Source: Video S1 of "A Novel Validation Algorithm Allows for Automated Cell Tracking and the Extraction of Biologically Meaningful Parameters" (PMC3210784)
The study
The authors develop software that follows individual unlabelled cells through time-lapse image series and checks its own output. They compare it with reference data sets in which people manually corrected cell positions, outlines and lineages.

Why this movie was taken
It is the raw image series behind reference data set A. It shows adult stem cells from the exocrine pancreas of rat (Rattus norvegicus), passage 48, in a polystyrene dish in DMEM with 10% serum at 37°C and 5% CO2. There is no treatment, stain or fluorescent marker; grey levels come from transmitted light. The caption says oblique illumination, while the methods mention a 4x phase-contrast objective. Single panel, one fixed field, 209 frames, 15 min apart, 52 h in total. No clock or scale bar is visible in the two frames checked. Original images were 1376 x 1038 pixels at 1.6 µm per pixel (about 2.2 x 1.7 mm); the movie is 720 x 576, so its exact scale is uncertain.

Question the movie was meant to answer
How do the number, shape, size, brightness, position and divisions of the cells in this field behave over time?

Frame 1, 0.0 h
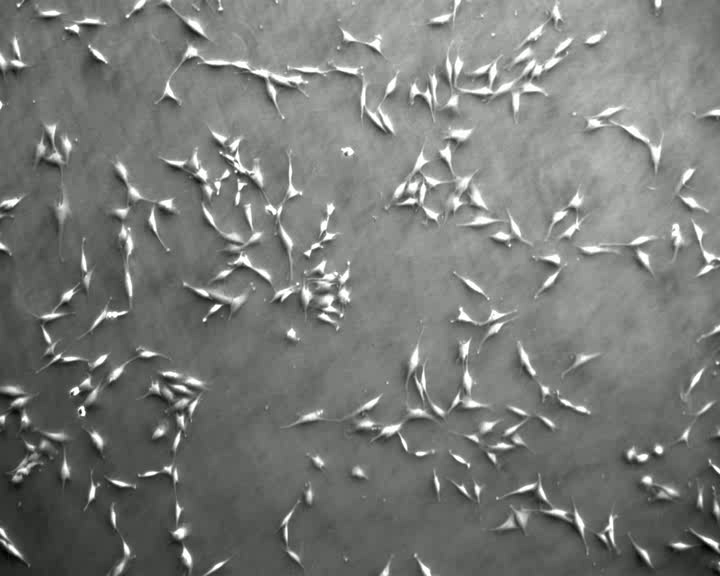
These are adult stem cells from rat exocrine pancreas, growing as a sparse, adherent population on plastic. Passage 48 means the line has already been through many rounds of expansion. In adherent cells of this kind, integrins grip serum proteins such as fibronectin and vitronectin adsorbed to the dish, actin pushes out the leading edge, and myosin pulls the rear forward. Before division such cells usually withdraw their processes and round up, then the daughters respread. With no treatment or label, the movie follows this ordinary cycle of crawling, dividing and perhaps dying, and asks how it changes cell number, shape and spacing over 52 h.

At the start most cells are attached and polarised: they are spindles with one or two long, tapering processes, or three-cornered cells with competing protrusions, a mesenchymal-like shape typical of motile cells. They are unevenly spread, some joined tip to tail in chains and others packed in small groups, with much bare dish between. The groups may be recent sister families or cells that met and stayed in contact; one frame cannot tell. A few compact cells, thick and therefore bright, have rounded up. They could be in mitosis, poorly attached or dying, and only their next behaviour will distinguish these.

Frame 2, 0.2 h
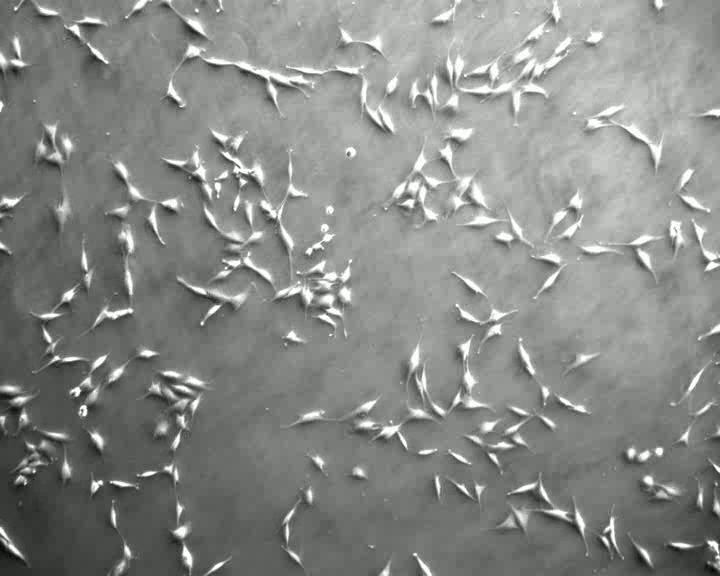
Over these 15 minutes the population barely relocates, because these cells crawl slowly relative to the frame interval. Most spindles, chains and clusters keep their places and neighbours, while individual cells remodel their processes. Near the lower left, one spindle pulls in its long extensions and becomes compact, with a small bright knob at its side. That is probably actomyosin contraction after adhesions let go, and could precede either a turn or rounding.

Rounding is now clearer in a few cells. Beside the dense central cluster, the tapered material seen earlier has become two small, separate round bodies. They could be rounded neighbours, a new daughter pair or blebbing fragments; one interval cannot decide. The isolated bright cell above them changes from irregular to compact and round. The row of three rounded cells toward the lower right and the ring-like bright cell at lower left stay round, so their fate remains open. No division or death can yet be confirmed.

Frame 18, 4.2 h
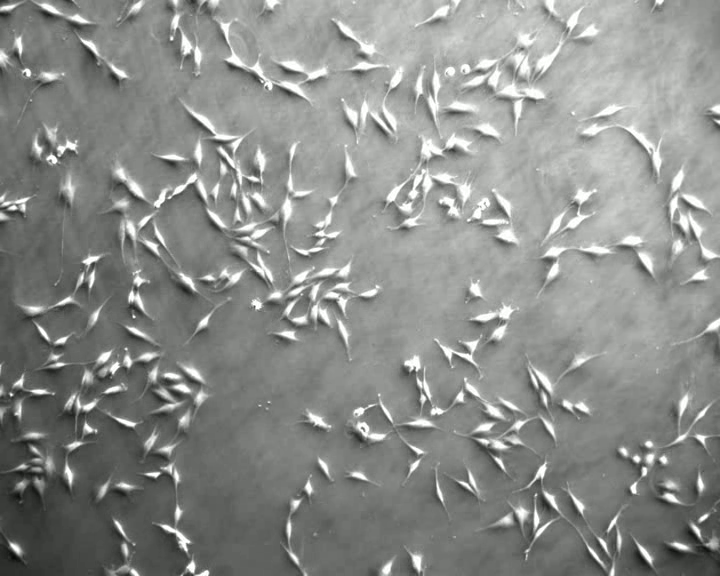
The population is now proliferating: cells round up at scattered sites, split and respread as separate daughters. On the left, one cell is round at 1.0 to 1.2 h, two-lobed at 1.5 h and two elongated cells by 2.0 h. Near the central cluster, the isolated round cell is splitting at 0.8 h and has become two spreading daughters by 1.0 h. The two small bodies below it become two-lobed in the same interval and then form a chain of short cells, so they were neighbouring mitotic cells and not blebbing fragments. The ring-like cells at lower left also bleb and respread. This brief rounding fits mitosis: in other cells, CDK1-cyclin B1 drives disassembly of focal adhesions (PMC9106588), and active Ect2 helps form a stiff, rounded cortex (PMC3763371). The rounding is unsynchronised, as expected without treatment, and the field is visibly fuller.

The lower-right trio differs. Its cells become two-lobed from about 1.2 h and are five or more bodies by 2.8 h, so they apparently divide, yet the daughters stay round and hardly spread.

Crawling also loosens the long upper chain into shorter groups. A cell left of the central cluster rounds at about 2.8 h and is spiky, still unspread, at 4.2 h; its fate is open. I see no clear death.

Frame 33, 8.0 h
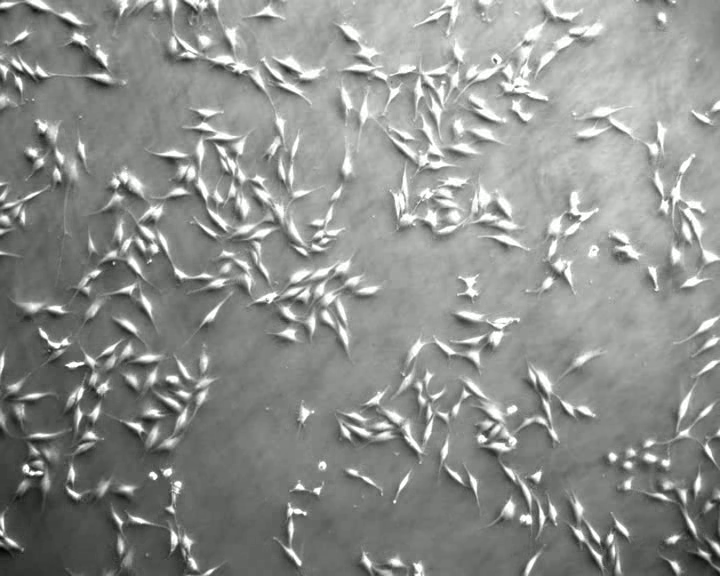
Proliferation continues, with cells repeatedly rounding at scattered sites, dividing and soon respreading. The two round cells at the lower centre at 4.2 h have split by about 4.8 h, and by 5.5 h their daughters lie in a fan of side-by-side spindles. Below them a lone spindle gives a complete sequence: round at 6.8 h, two-lobed at 7.2 h and two elongated cells in line by 8.0 h. In the arched chain at upper right, two cells round at about 5.5 h, and their daughters are elongated by 6.8 h. At left, two spread neighbours round up side by side by 7.5 h and are already stretched and splitting at 8.0 h. These are two adjacent mitoses almost together, which hints that neighbours can share cycle timing.

The spiky cell reaches the edge of the central cluster by about 5.0 h but is still compact and bright there at 8.0 h, about five hours after it rounded. That is far longer than the mitoses around it, so it may adhere poorly or be damaged; it has neither clearly divided nor broken up. The lower-right cells also stay round, but because they have divided in this state, weak spreading is a better explanation than poor viability. The field becomes fuller mainly within existing groups, consistent with daughters settling nearby, while open dish persists between them.

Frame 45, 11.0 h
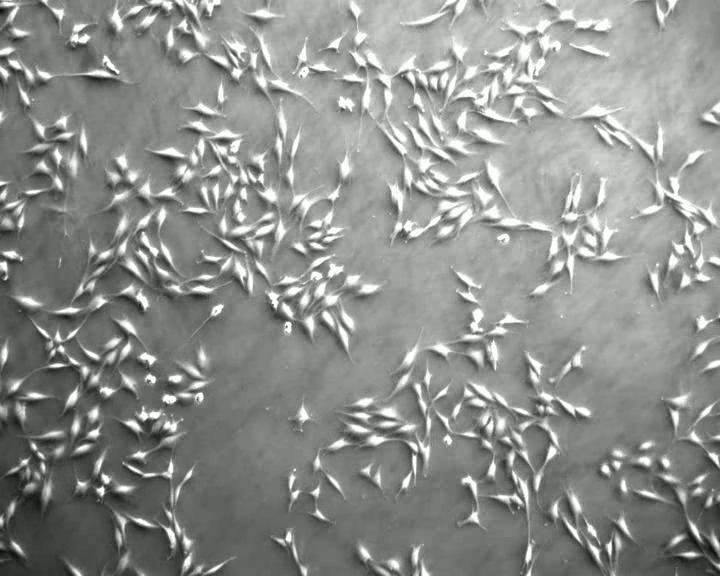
Division continues across the field, but mitotic entry now looks clustered within one group. In the lower-left colony, most cells are still spread at 10.0 h; by 11.0 h roughly half a dozen or more are round, some in close pairs, so the latest are probably daughters. Such local timing would suit recent descendants of one cell, whose cycles have not yet drifted apart, although shared detachment or stress is possible until they respread. Nearby, a long spindle rounds its body by 11.0 h while keeping a thin tail anchored to the dish, as retraction fibres do in other adherent cells entering mitosis.

Rounding elsewhere resolves quickly: cells in the upper-middle ring, bright and compact at 8.5 h, are spindles by about 9.5 h. The persistent lower-right group now contains dimmer, oval, partly flattened cells, as expected if they simply spread slowly. The lone star-shaped cell contracts and re-extends without dividing.

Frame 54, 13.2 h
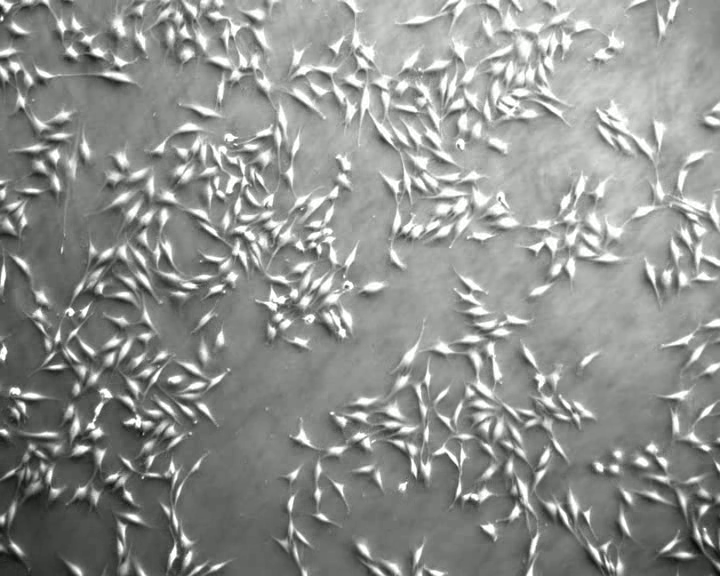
Rounding in the lower-left colony proves to be a brief stage of proliferation. Most cells that were round at 11.0 h have flattened by 11.5 to 11.8 h and become closely packed spindles, which argues against the detachment or stress I had left open. The tailed cell beside them gives the clearest division: it is compact at 11.5 h, two-lobed by about 12.0 h, and by 13.0 h two separate spindles lie side by side. The daughters probably rebuild focal adhesions and push out actin-driven protrusions, restoring polarity within about an hour.

Other cells of this colony enter mitosis later. One chain cell rounds by 12.5 h and leaves two small round bodies at 13.2 h, probably fresh daughters, so the burst was only partly synchronous.

The lone star-shaped cell narrows, compacts, then creeps toward the neighbouring group and extends a process to it, so its contraction preceded migration. The slow-spreading lower-right cells remain mostly compact. Daughters fill gaps within groups, while wide open dish remains between them.

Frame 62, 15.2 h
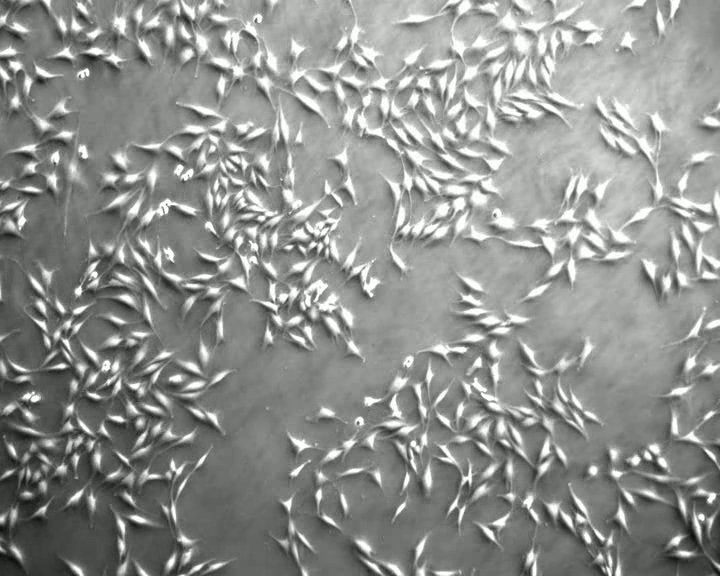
Mitosis now shifts from the lower-left colony to the group above it. In the colony, the two small round bodies of 13.2 h have become spindles by 14.0 h, which supports reading them as fresh daughters. Another cell there is round at 14.0 h, a stretched bright pair at 14.5 h, and largely flattened by 15.0 h. A knot of round cells low in the colony also respreads within about half an hour.

By 15.0 to 15.2 h, cells that were spread at 14.5 h have rounded between the upper-left edge and the central clusters, several as close pairs. The long-tailed spindle at upper left has withdrawn into a round, then two-lobed body. Such speed fits late mitosis, when a contractile ring splits the cell before the daughters readhere.

In the crowded upper-middle colony, spindles lie increasingly side by side, probably because neighbours block sideways spreading. The slow-spreading lower-right cells mostly stay compact, but one is two-lobed at 14.8 h and two bodies by 15.2 h, so poor spreading does not keep them from dividing. I see no clear death.

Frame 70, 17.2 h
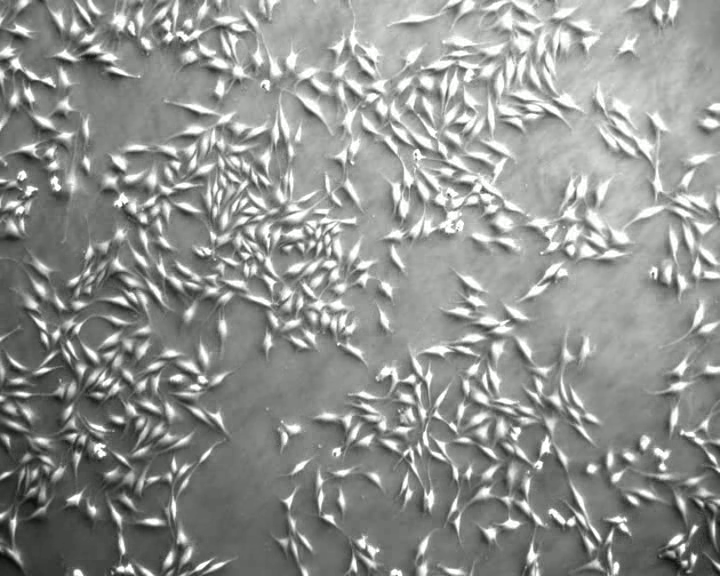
Mitosis keeps moving through the population and has now reached the lower edge of the upper-middle colony. Its orderly row of spindles at 15.2 h is broken up by 17.2 h by several round cells, some in close pairs. Local clustering again fits related cells with similar cycle timing, though shared conditions could contribute.

A cell standing apart at the left margin of the lower-centre colony shows a full division: three-cornered at 15.2 h, round at 15.5 to 16.0 h, two-lobed at 16.2 h, respreading at 16.5 h and two separate cells by 17.2 h. Cytokinesis and early readhesion thus take well under an hour.

At the lower edge of the dense central cluster, cells round at 15.5 to 16.0 h are short spindles packed side by side by 17.0 h. Those daughters probably have little free dish between neighbours, so division raises local density more than it extends the colony. Most upper-left pairs have also flattened, supporting their reading as daughters. The slow-spreading lower-right cells remain compact, though some appear to split again by 17.2 h.

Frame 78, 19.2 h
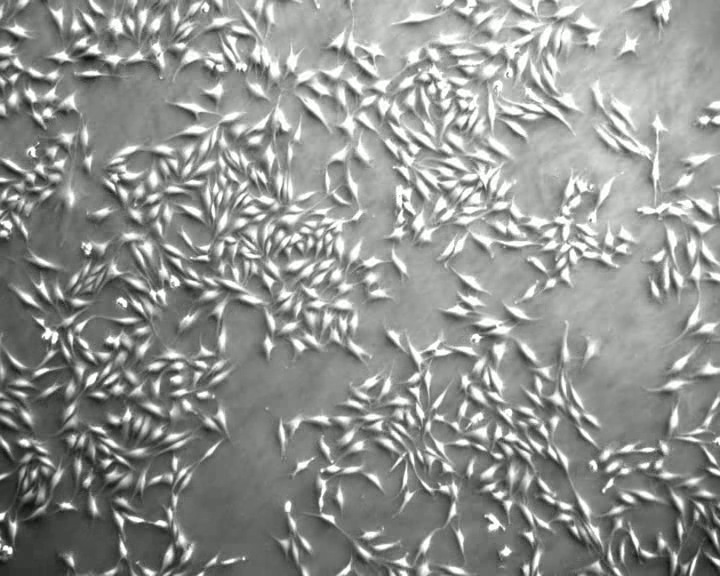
Mitosis now sweeps through the small group right of the upper-middle colony. Several of its spread cells have rounded by 18.0 h and respread by 19.0 to 19.2 h, leaving a tighter cluster of short spindles. The right edge of the lower-left colony does the same: round cells at 18.0 h are bright pairs by 18.5 h and lie flattened side by side by 19.2 h.

Between that colony and the dense central cluster, one spindle draws its body together by 18.5 h while a thin tail stays attached, then rounds and is two-lobed at 19.2 h. A nearby cell is round for at least 15 minutes, two-lobed at 19.0 h and two bodies at 19.2 h. Probably the mitotic cell keeps a few adhesions that later guide respreading.

The lower-right group, mostly compact until 18.8 h, has elongated into spindles along its upper side by 19.2 h. Its small bodies became more numerous just before, at 17.5 to 18.8 h, so these spindles are probably in part new daughters. What delayed their spreading remains unclear.

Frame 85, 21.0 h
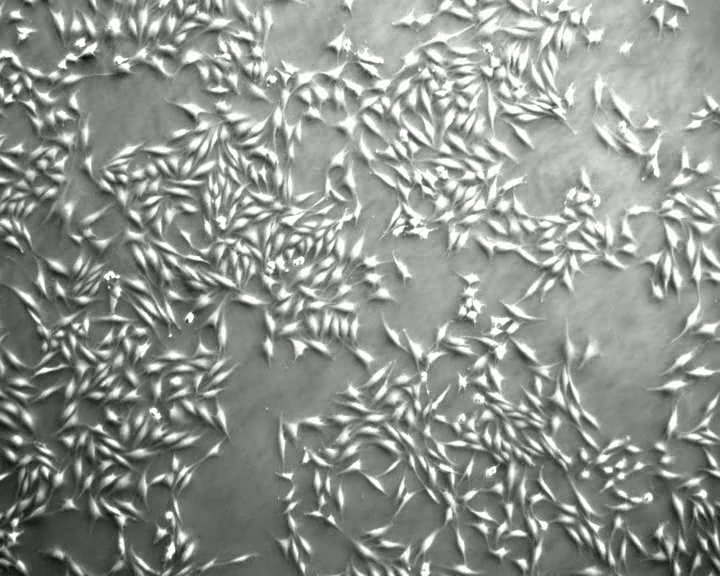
Mitosis now flares in several small groups at once while the larger colonies keep dividing cell by cell. In the short bridge between the upper-middle and lower-centre colonies, most spindles round by 20.5 h and form a column of compact bodies at 21.0 h, some probably new daughters. The lower-right group rounds again by 20.0 h and is a looser cluster of small oval bodies by 21.0 h, so its earlier elongation was probably followed by a round of division.

A cell in the gap above the dense central cluster gives the clearest sequence: three-cornered at 19.2 h, compact at 19.5 h, round at 19.8 to 20.0 h, a stretched pair at 20.5 h and flattening at 20.8 to 21.0 h. Rounding probably dismantles most adhesions, and the daughters quickly rebuild them.

At upper right, the long-tailed spindle withdraws its tail and becomes compact, probably entering mitosis. I see no clear death, and wide bare dish remains.

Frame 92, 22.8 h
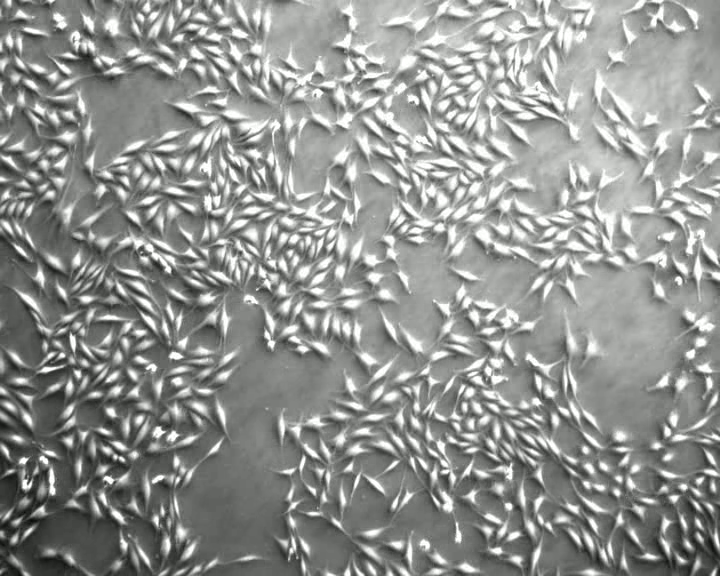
Mitosis now runs through the spindles bordering the bare dish at the right. One is stretched out at 21.2 h, round at 21.5 h, two-lobed at 22.0 h, pulling apart at 22.2 h and two spread cells by 22.5 to 22.8 h. Cells just above it round and become a column of compact and star-shaped bodies, probably daughters at different stages of readhesion. With open dish beside them, this pair can spread apart, probably because free adhesion sites let each daughter extend protrusions in several directions.

The bridge column that was compact at 21.0 h is spread by 21.5 to 22.0 h, supporting a local burst of division. New round cells then appear just below it, in the lower-left corner and among the spindles above the bare area, so mitotic entry remains staggered. The lower-right group still contains many small oval cells, again respreading slowly after their last rounding. The long-tailed upper-right cell is compact, then two-lobed and respreading, consistent with division.

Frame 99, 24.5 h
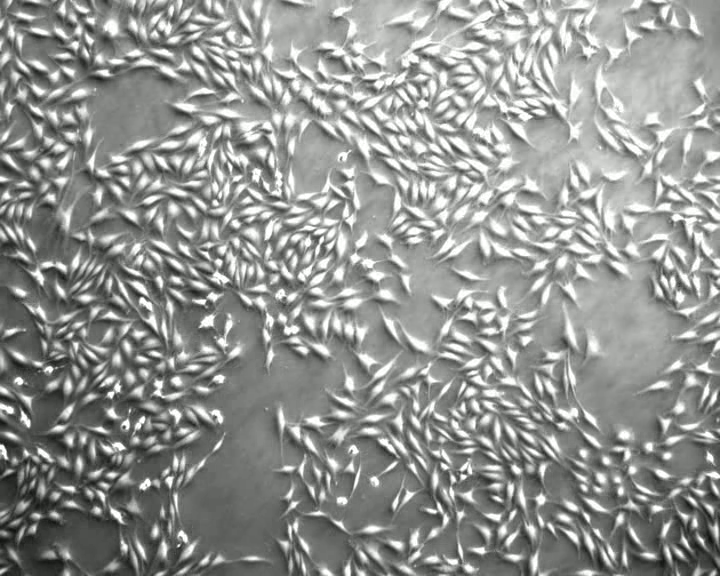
Mitosis has returned to the lower-left colony, where about 12 h earlier (11.0 h) many cells rounded together. That spacing would suit daughters of the earlier burst reaching mitosis again, but I cannot trace the lineages. Near its lower right, two compact cells at 22.8 h become four small bright bodies by 23.5 h and lie flattened among their neighbours by 24.0 h, so two adjacent cells probably divided almost together. The bright corner cells also flatten by 23.5 h into tightly packed spindles.

New entries continue: a long spindle at the colony's edge, stretched out until 23.5 h, is round at 24.0 h and still undivided at 24.5 h. This half hour probably covers spindle assembly and chromosome alignment, before cytokinesis. Three cells in the open pocket of the lower-centre colony also round late.

At the right margin, the compact column spreads and the group above becomes short, crowded spindles, supporting their reading as daughters. Many lower-right cells remain small and oval. I see no clear death.

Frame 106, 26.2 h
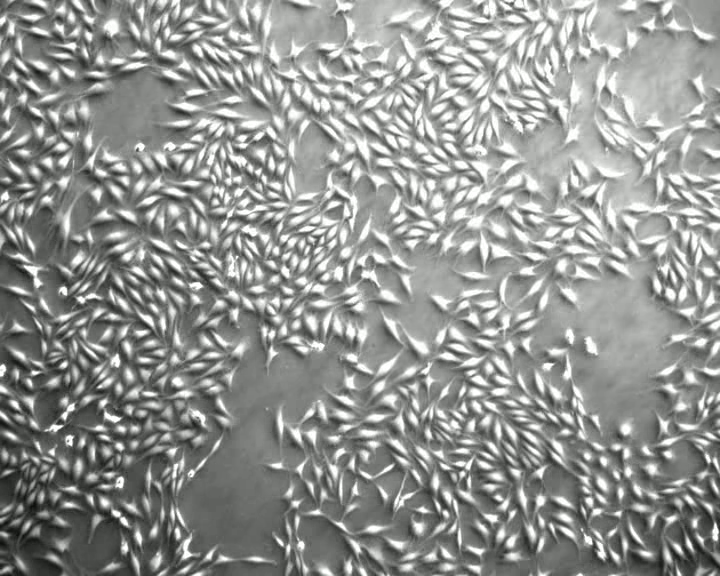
The lower-left colony passes the peak of its second wave of division, though mitotic entry does not stop. Most of the round or paired cells seen at 24.5 to 25.0 h are flattened by 25.5 h and lie among crowded spindles, so adhesion and polarity return within about an hour. A round cell near the colony's free edge is two-lobed at about 25.0 h and flattened by 25.5 h, but several other cells low in the colony are round again at 26.0 to 26.2 h. The three round cells in the lower-centre pocket have also respread, again suggesting mitosis rather than loss of viability. In the dense central cluster, bright cells and pairs at 25.2 h lie among short spindles at 25.8 to 26.2 h, so it is dividing too.

Other entries are scattered. At the left border of the right-hand bare dish, two neighbouring cells that were spread or elongated until 25.5 h contract by 25.8 to 26.0 h and are bright, compact bodies at 26.2 h. Two more round up beside the upper-left bare patch. Cells with free dish beside them therefore also round up, probably for mitosis, although none of these four has clearly divided yet.

Inside the colonies, short spindles pack closer together, while the wide bare areas change little.

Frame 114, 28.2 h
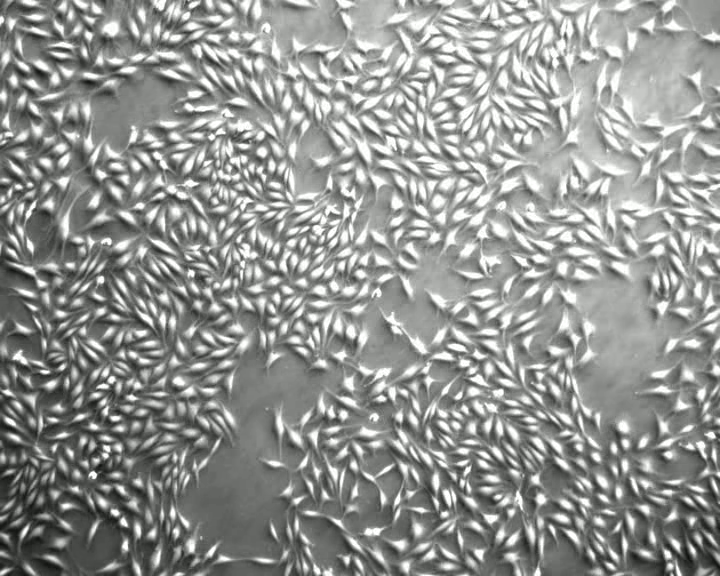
The proliferating cells at the left border of the right-hand bare dish now complete the rounding left open earlier. The compact bodies there brighten and become more numerous at 26.5 h, flatten by 27.0 h, and are spread, angular cells by 28.2 h, which strongly suggests division and readhesion. The two round cells beside the upper-left bare patch are stretched by 27.0 h and later flatten too.

In the lower-left colony, mitosis passes between neighbours: one round cell at 26.2 h is joined by another at 26.5 h, both give way to pairs of small bodies by 27.0 to 27.2 h, and most of these flatten by 28.0 h as new round cells appear just below. A second pocket lower in the colony behaves similarly, so its second wave of division trails on cell by cell.

A fresh burst begins in the dense central cluster, with many small bright bodies at 28.0 to 28.2 h. Some are probably new daughters, held compact by crowding. Two spindles in the central gap also contract, their fate still open.

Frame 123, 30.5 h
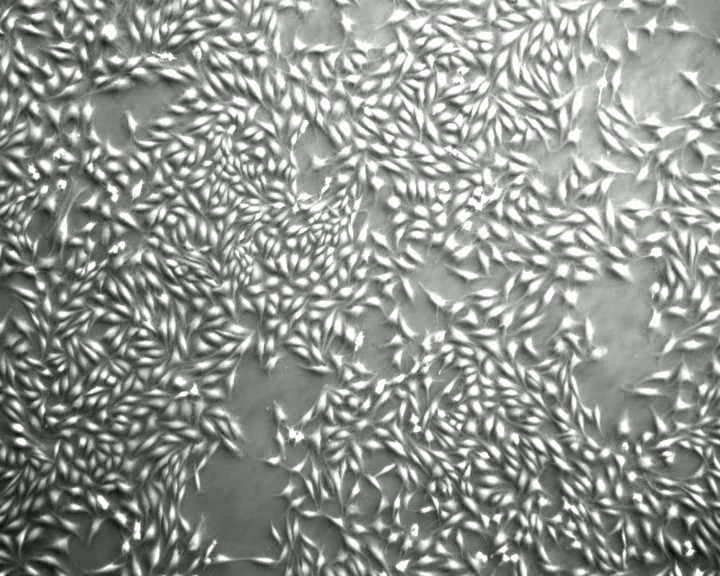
The dense central cluster finishes its burst: bright bodies of 28.2 to 28.5 h flatten by about 29.5 h into a mosaic of unusually small, short cells. Division halves cell volume and the crowded daughters have little dish to spread on, which probably keeps them small until they grow. Mitosis meanwhile passes to their left, where two neighbours are round at 29.5 h, appear lobed at 29.8 h and have flattened by 30.5 h, as new cells round nearby.

A large, thinly spread cell there, with long parallel fibres that may be actin bundles, stays flat while its neighbours divide. It may have left the cycle, but two hours cannot show that.

Another burst crosses the lower-right region at 29.5 to 30.0 h, and many of its cells are still compact at 30.5 h. A cell facing the lower bare dish rounds at 29.2 h but keeps a thin tail on the dish, splits by 29.8 to 30.0 h, and its daughters respread along that tail, probably using the adhesions it kept. Its neighbour rounds next and is two-lobed at 30.5 h. The contracted pair in the central gap gives way to spread spindles, consistent with division. I see no clear death.

